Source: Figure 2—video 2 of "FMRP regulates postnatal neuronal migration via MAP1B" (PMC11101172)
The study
FMRP is an RNA-binding protein whose loss causes fragile X syndrome. The authors ask whether it plays a part in the migration of neurons that are born in the ventricular/subventricular zone and travel along the rostral migratory stream (RMS) to the olfactory bulb. They film these neurons in acute brain slices from control and Fmr1-null mice.

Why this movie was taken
It is the Fmr1-null (no FMRP) example, paired with a control movie. Pups were electroporated with a GFP plasmid at postnatal day 2; 250 µm sagittal slices were cut at P6 to P10 and kept at 32°C. Green is GFP, filling a subset of RMS neurons; unlabelled cells are not visible. Confocal or two-photon imaging, one image every 3 min; the printed clock runs from 0 to 168 min. Single panel, scale bar 50 µm. A white arrow is drawn in the first frame; its meaning is not stated. The file has more distinct frames than one such series needs, so the sequence may be repeated.

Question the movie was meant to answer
How do RMS neurons lacking FMRP move over time, in speed, pausing, path and direction?

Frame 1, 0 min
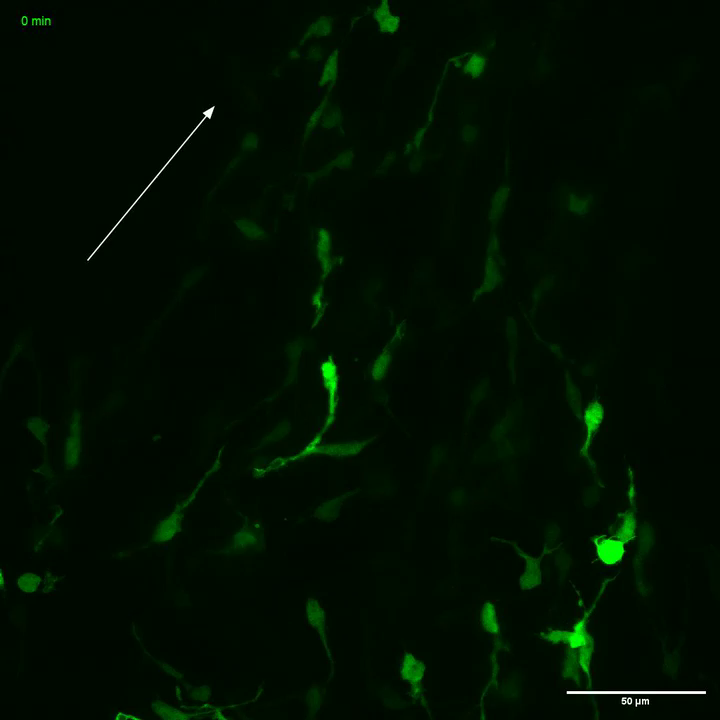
These are immature neurons born in the ventricular/subventricular zone, labelled with GFP four to eight days earlier and now caught travelling in the RMS toward the olfactory bulb. From other work, such neurons move in steps: the leading process extends and samples the path, the centrosome moves into a swelling ahead of the nucleus, then microtubules and actomyosin bring the nucleus forward, and the cell pauses. FMRP controls the translation of many mRNAs, including ones for cytoskeletal regulators such as MAP1B, so its loss could disturb the timing or steering of this cycle. The movie will test that through speed, pauses, path and direction.

At the start, most labelled cells keep a migratory form, with a spindle-shaped soma and one main process, as in the lower-left neuron whose process extends about 30 µm along the arrow, which probably marks the route to the bulb. Alignment is loose, however. Several somata have their long process pointing the opposite way, and one cell at lower right carries a forked process, perhaps sampling two paths. The very bright round cell nearby lacks clear polarity and may be unhealthy. One frame cannot separate leading from trailing processes, or moving from paused cells, nor attribute this disorder to missing FMRP.

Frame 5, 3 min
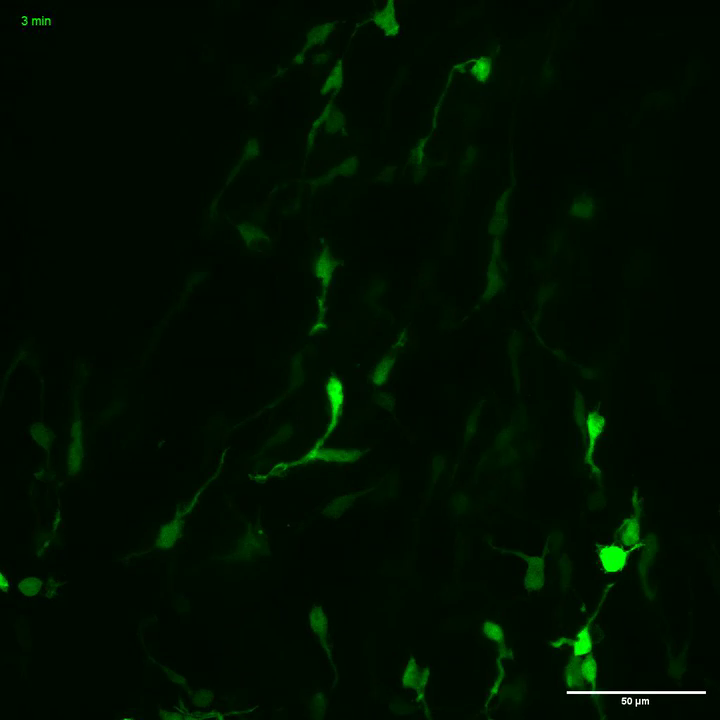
At least two neurons are now translocating their somata, and both move away from the direction of the arrow. The field drifts by roughly 2 to 3 µm, but the very bright central neuron and the one ahead of it along the arrow each advance a further ~5 µm or so into their long process, while the process tips barely move. This identifies those processes as leading and fits nucleokinesis: probably actomyosin and microtubule motors pull the nucleus toward an anchored front. So some cells that appeared misoriented are truly travelling that way, if the arrow does mark the route to the bulb.

Other neurons are remodelling with little net soma movement. One at the right shortens its process by several µm, whereas a fainter neuron extends a thin process from its lower end. The neuron along the arrow and the forked cell stay nearly in place, consistent with pausing, though 3 min cannot establish pause length. Short protrusions on the bright round cell weaken my suggestion that it is unhealthy. No FMRP effect can be inferred without the control.

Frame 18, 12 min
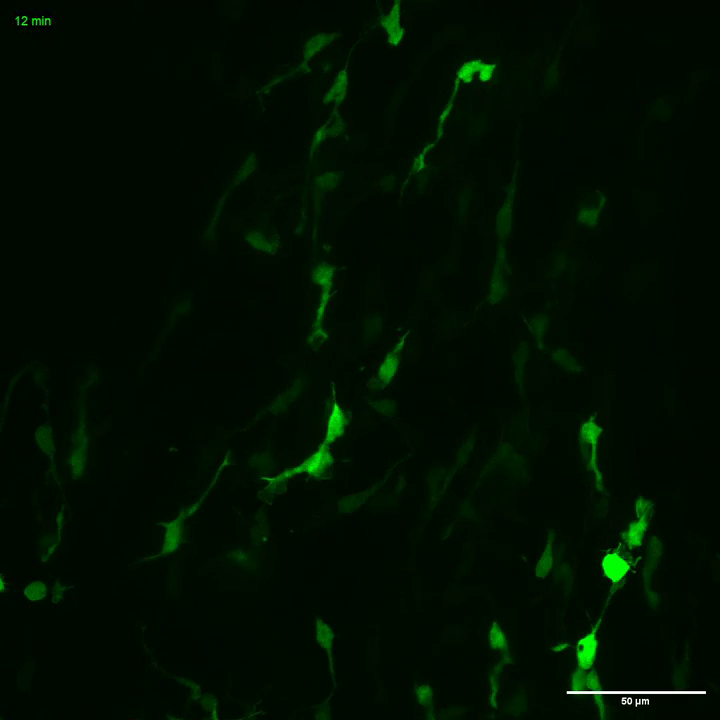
Several neurons are now passing through different phases of the migration cycle. The forked neuron supports my idea that it was sampling two paths: it keeps both branches until 6 min, then by 9 min loses the longer one and becomes a teardrop pointing into the shorter one. By 12 min it is a narrow spindle, its soma about 5 µm along that branch after allowing for drift. Probably traction and microtubules stabilised one branch while the other collapsed, though a tip leaving the focal plane could look similar.

The bright central neuron and the cell lying across its process both move several µm along what looks like a shared route, with the first now leaving a thin trailing process. The upper neuron with a bent process forms a swelling ahead of its soma, as expected before nucleokinesis, while its tip extends. The neuron along the arrow remains paused but grows short protrusions from its soma and rear, so pausing does not mean inactivity.

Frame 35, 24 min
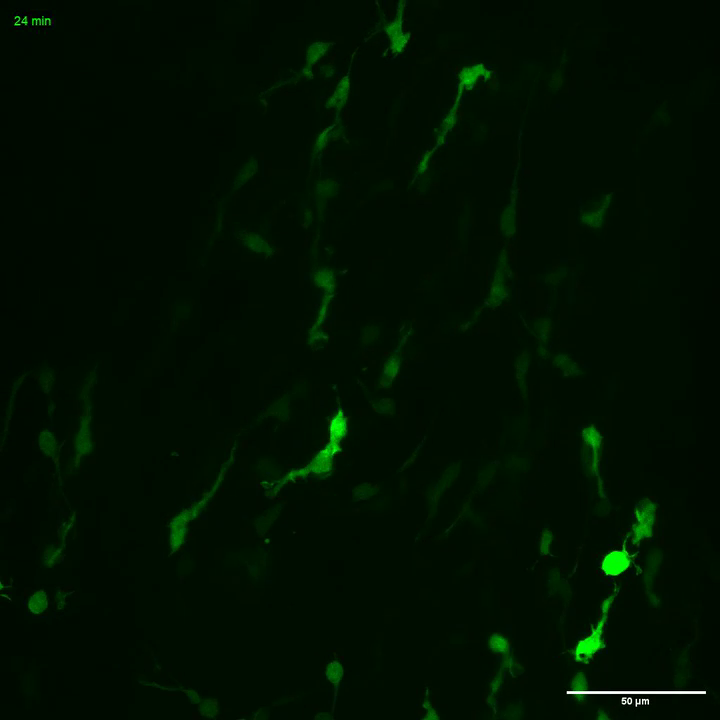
The neurons are alternating between travel and pausing, each on its own schedule. Near the lower edge, one soma moves about 11 µm into its process after allowing for drift, mostly between 15 and 21 min, and rounds up as the process shortens. This is nucleokinesis, again opposite to the arrow. The two central neurons, which had been advancing along a shared route, now hold almost still.

The neuron along the arrow is ending its pause: its side and rear protrusions retract and its soma tapers into a thickened process, probably as actomyosin contraction at the rear pushes it forward. The bright neuron below the round cell also withdraws a side branch and forms a swelling in its remaining process by 21 min, probably where the centrosome enters before the nucleus.

A swelling does not guarantee prompt movement, however. The upper neuron's soma stays put and its tip pulls back, so the nucleokinesis I expected has not followed.

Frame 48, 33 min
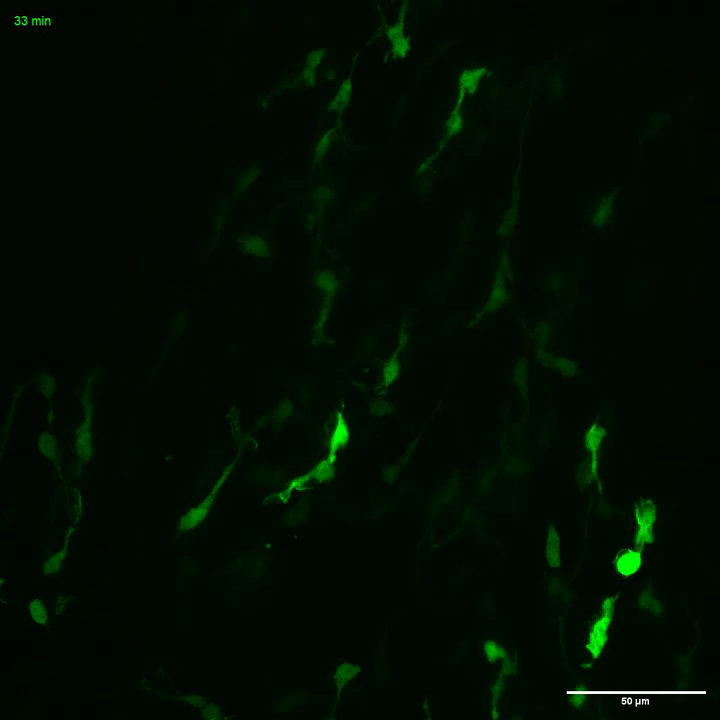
Two neurons that had been preparing to move now carry their somata forward, broadly in the arrow's direction, so this population travels both ways. The bright neuron below the round cell fits the predicted order: its process swelled by 21 min, its soma merges with the thickened process between 27 and 30 min, and by 33 min it is about 6 µm further on, with the tip nearly fixed and a small remnant behind. Probably actomyosin pushes the nucleus toward an anchored front.

The neuron along the arrow also ends its pause, its smooth, tapered soma advancing about 8 µm, mostly after 30 min. Meanwhile its leading tip curls and then splits into two short branches. The growth cone is probably sampling directions while the nucleus moves, so steering and translocation can overlap, although a neighbour's process may cross there.

The two central neurons still pause while reshaping their tips. Whether these pauses are abnormally long needs the control.

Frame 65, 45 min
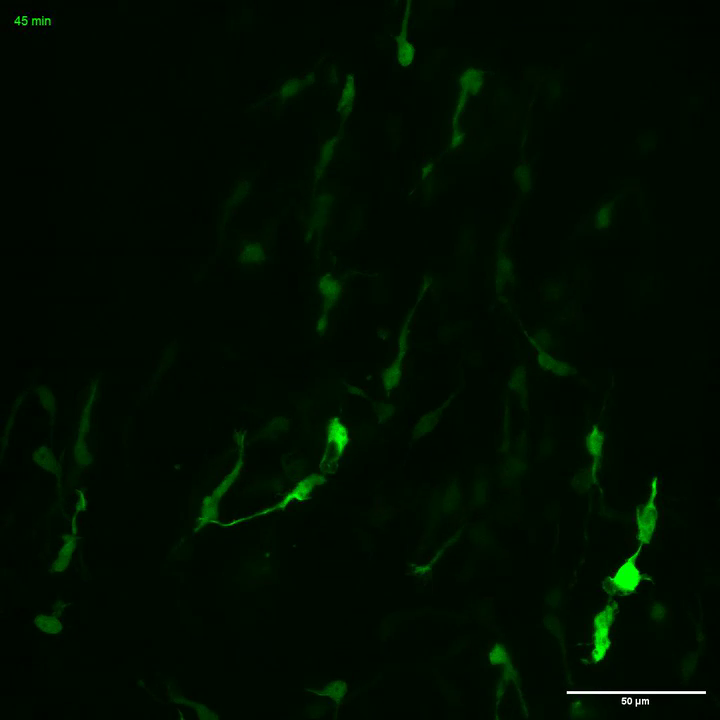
Exploration and soma translocation are now clearly separable in these neurons. The leading central neuron ends its pause by shooting out a thin process, roughly 25 µm in 6 min, to the rear of the neuron along the arrow. Its soma follows several µm only after 42 min, leaving a gap to its paused partner. Probably microtubules consolidate the new process before actomyosin moves the nucleus.

The neuron along the arrow completes the opposite phase: its soma advances a further ~9 µm as its process shortens and its split tip resolves to one. A fainter neuron to the right also travels with the arrow, about 20 µm, mostly by 39 min, while the neuron above the central pair lengthens its process without moving its soma.

The bright round cell now has a tapered body and broad protrusions, so my suspicion of ill health looks wrong. The neuron that was forked at the start and became a spindle at 12 min turns oval at 36 min and is gone by 39, so the outcome of its branch choice cannot be followed; leaving the focal plane or lysing would both fit.

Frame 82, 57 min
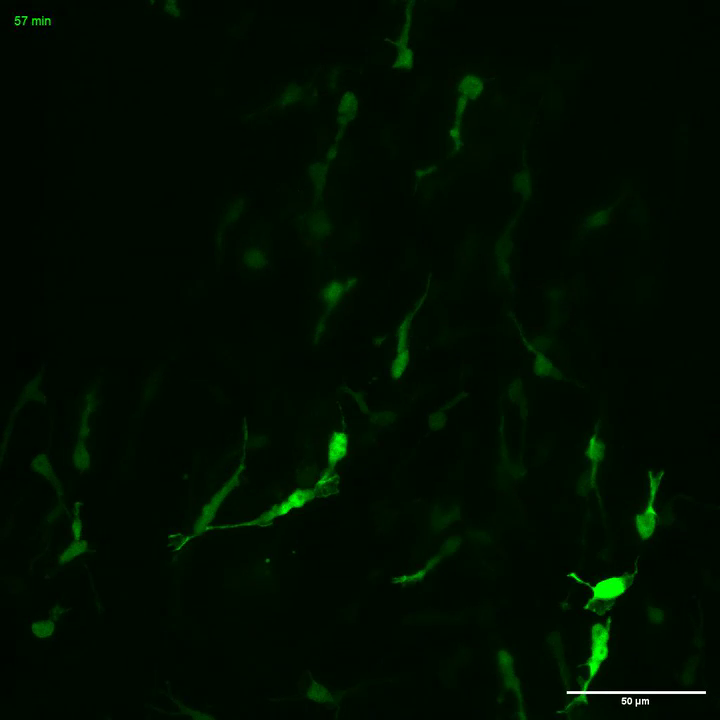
Several neurons now change the axis they explore, and the brightest, formerly round cell shows this best. Its process toward the neuron above thins to a short remnant, and from 51 min it sends a branching process sideways, stretching its soma along that new axis and shifting about 7 µm. Probably actin-driven outgrowth and microtubule entry favour a new front; this further weakens my idea of ill health. The neuron below it grows a long, split-tipped process away from the arrow's direction, so its earlier advance along the arrow may be reversing.

The central pair stays on course. The leader's soma moves about 6 µm, while a branched growth cone appears beyond the neuron along the arrow, probably the leader's tip, although that neuron's rear could be its source. The partner ends its pause, advancing about 4 µm behind a broad, sheet-like front touching the leader's rear. The neuron along the arrow extends its tip with little soma movement. Such redirection suggests unstable polarity, but only the control can show whether it is excessive.

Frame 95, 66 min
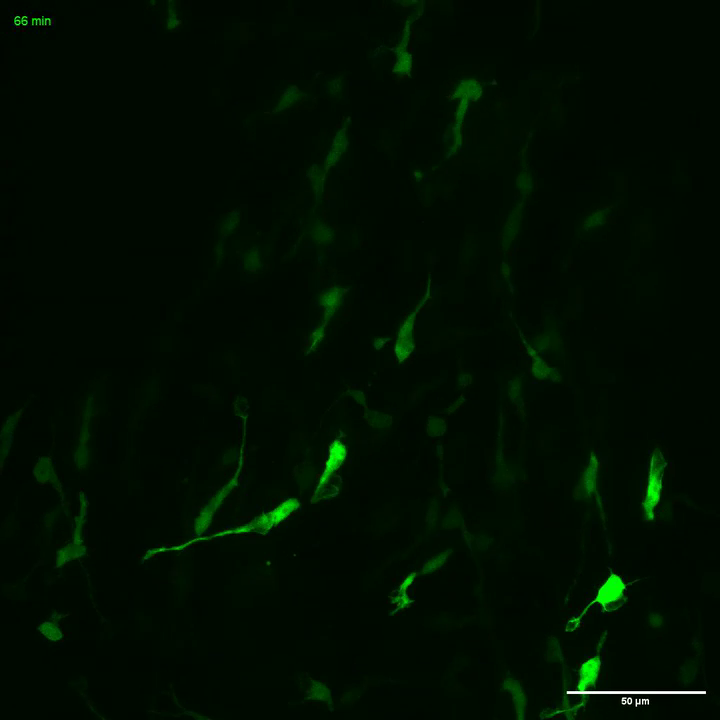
Several neurons now commit to the direction their processes had been exploring. The neuron below the brightest cell completes the reversal I suspected at 57 min: its soma moves about 8 µm into the new process, leaving a thin trailing process on its former leading side. Probably the centrosome and actomyosin machinery re-engaged at the opposite pole.

The brightest cell has not settled. Its sideways process thins by 60 min and is largely gone by 63, while a broad protrusion beside it narrows into a single process about 14 µm long with a swollen tip. So the sideways branch was not the lasting front I proposed; probably one protrusion stabilises as another collapses.

The central leader's process grows about 10 µm past the neuron along the arrow, confirming that the growth cone there was the leader's. Its soma follows by roughly 5 µm, opening a gap from its partner, so their contact was transient.

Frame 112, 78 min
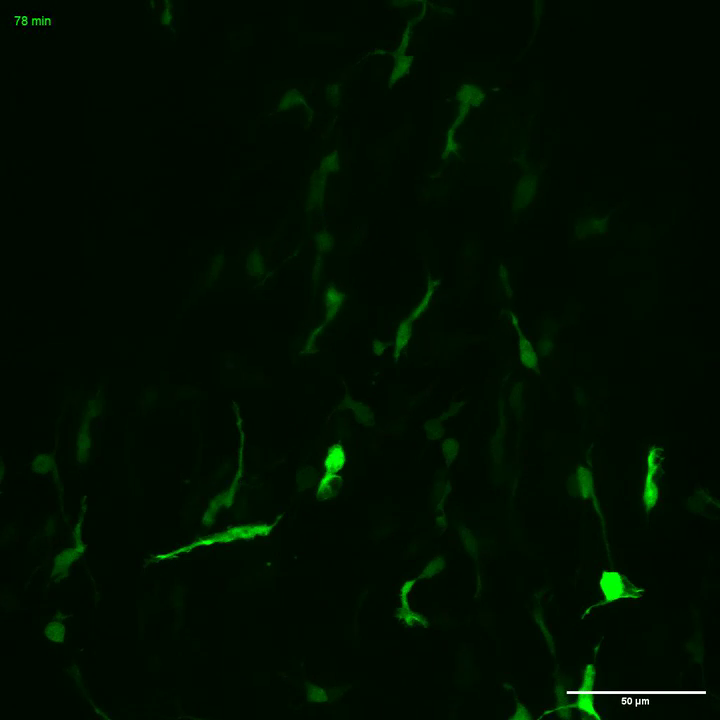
The central leader is now translocating its soma into its anchored process. Its cell body sits bulky at the rear at 69 min, then tapers and flows forward roughly 10 µm while the process tip retreats only a few µm, leaving a short trailing process. Probably actomyosin squeezes the rear while microtubules guide the nucleus. Its partner has paused again: the sheet-like front curls into a rounded lobe beside a nearly stationary soma, so that broad front did not sustain traction.

Other neurons also commit. The one below the brightest cell moves about 10 µm farther along its reversed course, while a neuron to the right moves about 6 µm into a process that points across the arrow's line, so a soma follows its own process whatever its angle to the presumed route. The neuron along the arrow barely moves as its broad growth cone collapses to a thin tip.

The brightest cell corrects my 66 min reading: the swollen-tipped process shortens, and a fan spreads from the opposite side. Its polarity remains unsettled, though linking this to FMRP loss needs the control.

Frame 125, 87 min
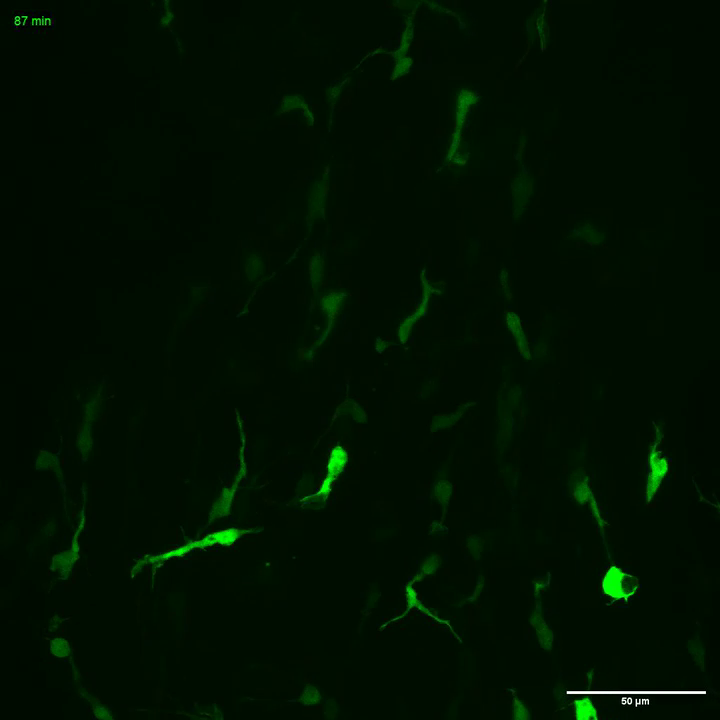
The neurons show steering and soma transport as separable steps. A neuron left of the brightest cell splits its broad growth cone at 81 min and, by 84 min, has two slender branches of about 15 and 20 µm, while its soma barely moves. Probably microtubules enter both actin-rich branches before one is chosen.

The central leader continues forward: its soma gathers into a compact bulge about 7 µm ahead, leaving a thin trailing process, while its branched tip also extends, so traction and exploration overlap. Its partner's curled lobe opens into a tapered process with a flattened tip, perhaps readying it to move, but its soma still pauses.

Other somata travel on different courses. One right of centre slides about 6 µm into its process at a wide angle to the arrow, while the neuron below the brightest cell continues its reversed course. The brightest cell loses its lower process, and its fan folds into a loop around a dark space, perhaps a vacuole or an unlabelled neighbour, so it still has no stable front.

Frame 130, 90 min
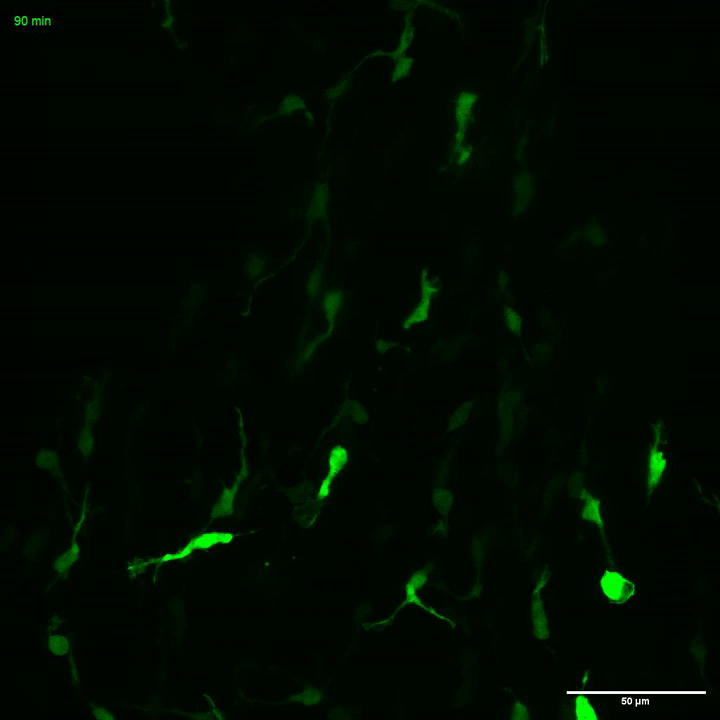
The neuron with the two slender branches now moves its soma before choosing between them. Its cell body advances about 7 µm to the fork while one branch lengthens by a few µm and the other shortens by a similar amount. Probably traction through both branches, with actomyosin contraction behind, can pull the nucleus to a branch point before one side wins, so steering and transport overlap here.

The central leader is still translocating: its compact bulge stretches into the process and moves roughly 5 µm, leaving a thinner trailing process behind a feathery, active tip. Its partner's soma stays put, but its process thickens into a swelling behind a thin, sheet-like front, perhaps where the centrosome enters.

Above the brightest cell, a soma slides about 7 µm toward it. Of two neurons right of centre, one moves about 8 µm with the arrow and the other about 5 µm at a wide angle to it, so each keeps its own course. The brightest cell's loop shrinks as its body rounds, making the fan another transient front.

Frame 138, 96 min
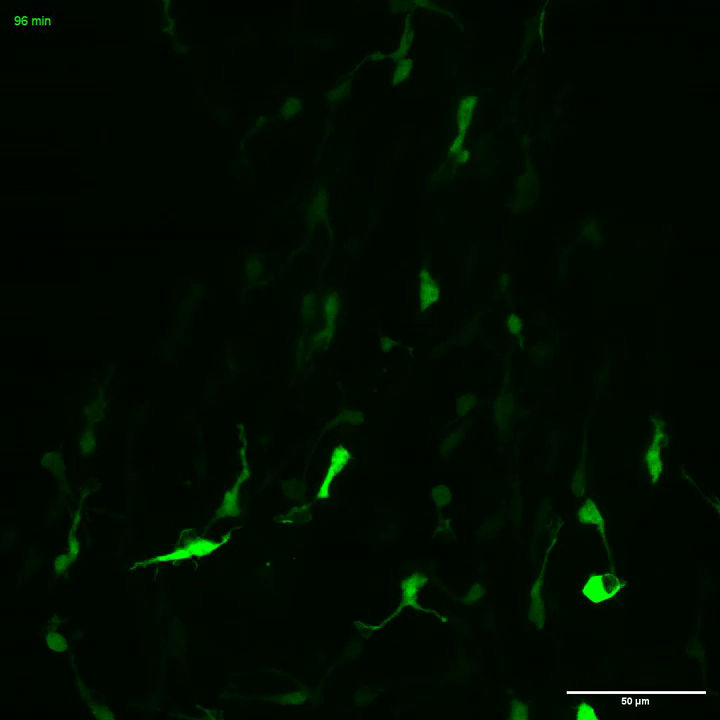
The neurons are exploring more than translocating over these 6 min. A neuron left of the brightest cell extends its process about 15 µm along the arrow: a forked growth cone at 93 min becomes one slender shaft with a tiny split tip by 96. Its soma barely shifts, consistent with microtubules consolidating one front before nucleokinesis.

The neuron that forked at 84 min, a different cell from the forked one lost at 39 min, still has not chosen. Its soma thickens at the branch point while one branch gains about 3 µm and the other loses a similar length, probably a continuing tug between two tractions. The central leader slows, exchanging its feathery tip for a thin one and raising side protrusions and a fan from its soma. Its partner's front spreads sideways, but the soma stays, so the swelling has not yet produced movement.

The brightest cell sprouts short points at 93 min, then becomes angular, shifting about 5 µm. It still encloses the dark space, so my reading of a shrinking, transient loop was premature; a vacuole or a wrapped neighbour remain possible.

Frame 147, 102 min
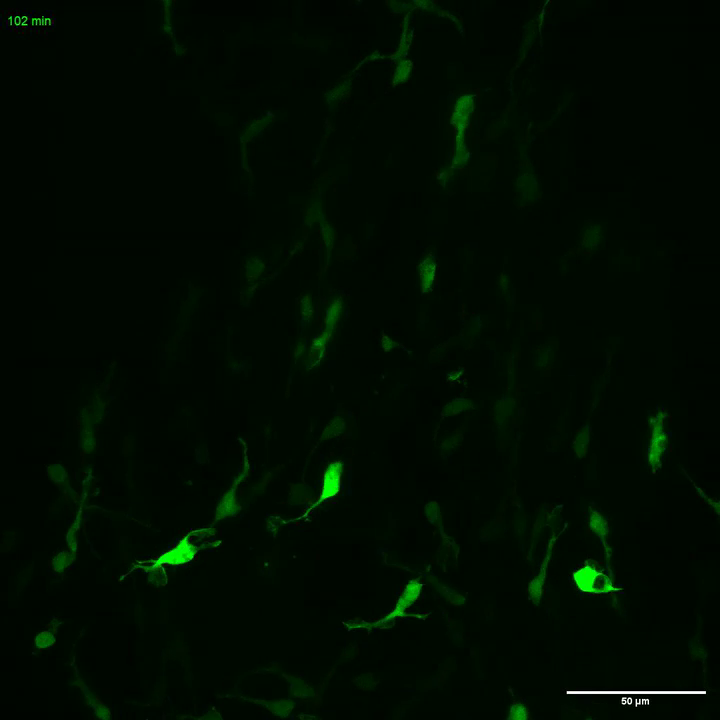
The neurons have moved from exploration to transport, and two fronts extended earlier now receive their somata. The central leader's partner ends its pause: its swelling broadens into a wedge by 99 min, then the soma rounds up about 8 µm forward by 102 as the sheet-like front narrows to a thin shaft. So the swelling did precede nucleokinesis, but late. The neuron left of the brightest cell follows its newly consolidated process by roughly 5 µm, probably driven by rear actomyosin.

The forked neuron seems to be choosing: its soma and proximal process align with the longer branch, leaving the other as a side branch. Near the brightest cell, a faint soma travels about 14 µm with the arrow while its neighbour moves several µm the opposite way, so nearby neurons do not share one direction.

The leader also carries its soma forward about 6 µm, mostly by 99 min, while raising looped lamellae at both ends, so ruffling at its surface does not stop traction. The brightest cell keeps its enclosed dark space while reshaping, still without a stable front.

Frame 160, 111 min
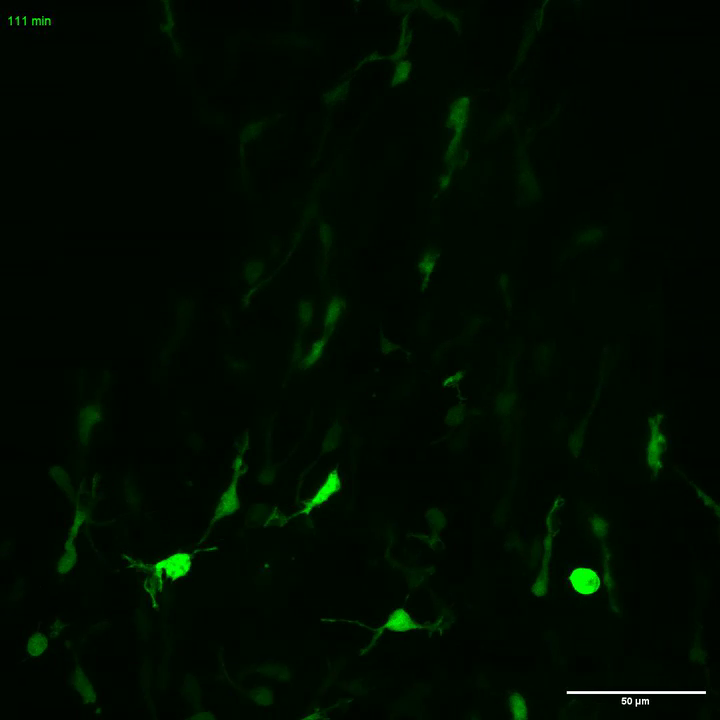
The brightest cell has given up its unsettled polarity, pulling in every protrusion by 108 min and becoming a smooth sphere about 11 µm across by 111. Probably cortical actomyosin contracts as its adhesions release. Preparation for division (known in RMS neuroblasts), temporary rest or injury could each cause this, so ill health is possible again. The enclosed dark space closes with the retraction, making a fold around a neighbour likelier than a stable vacuole.

The forked neuron corrects my 102 min reading that it was choosing a branch: its soma moves about 10 µm into the fork while its rear tail withdraws, leaving a multipolar cell with two slender processes on one side and a branched one opposite. Competing fronts thus persist after nucleokinesis.

The central leader becomes compact, its rear loops collapsing to one thin process while its front branches. Its partner's soma stretches about 5 µm into its process by 111 min. The neuron left of the brightest cell again extends its tip while its soma waits.

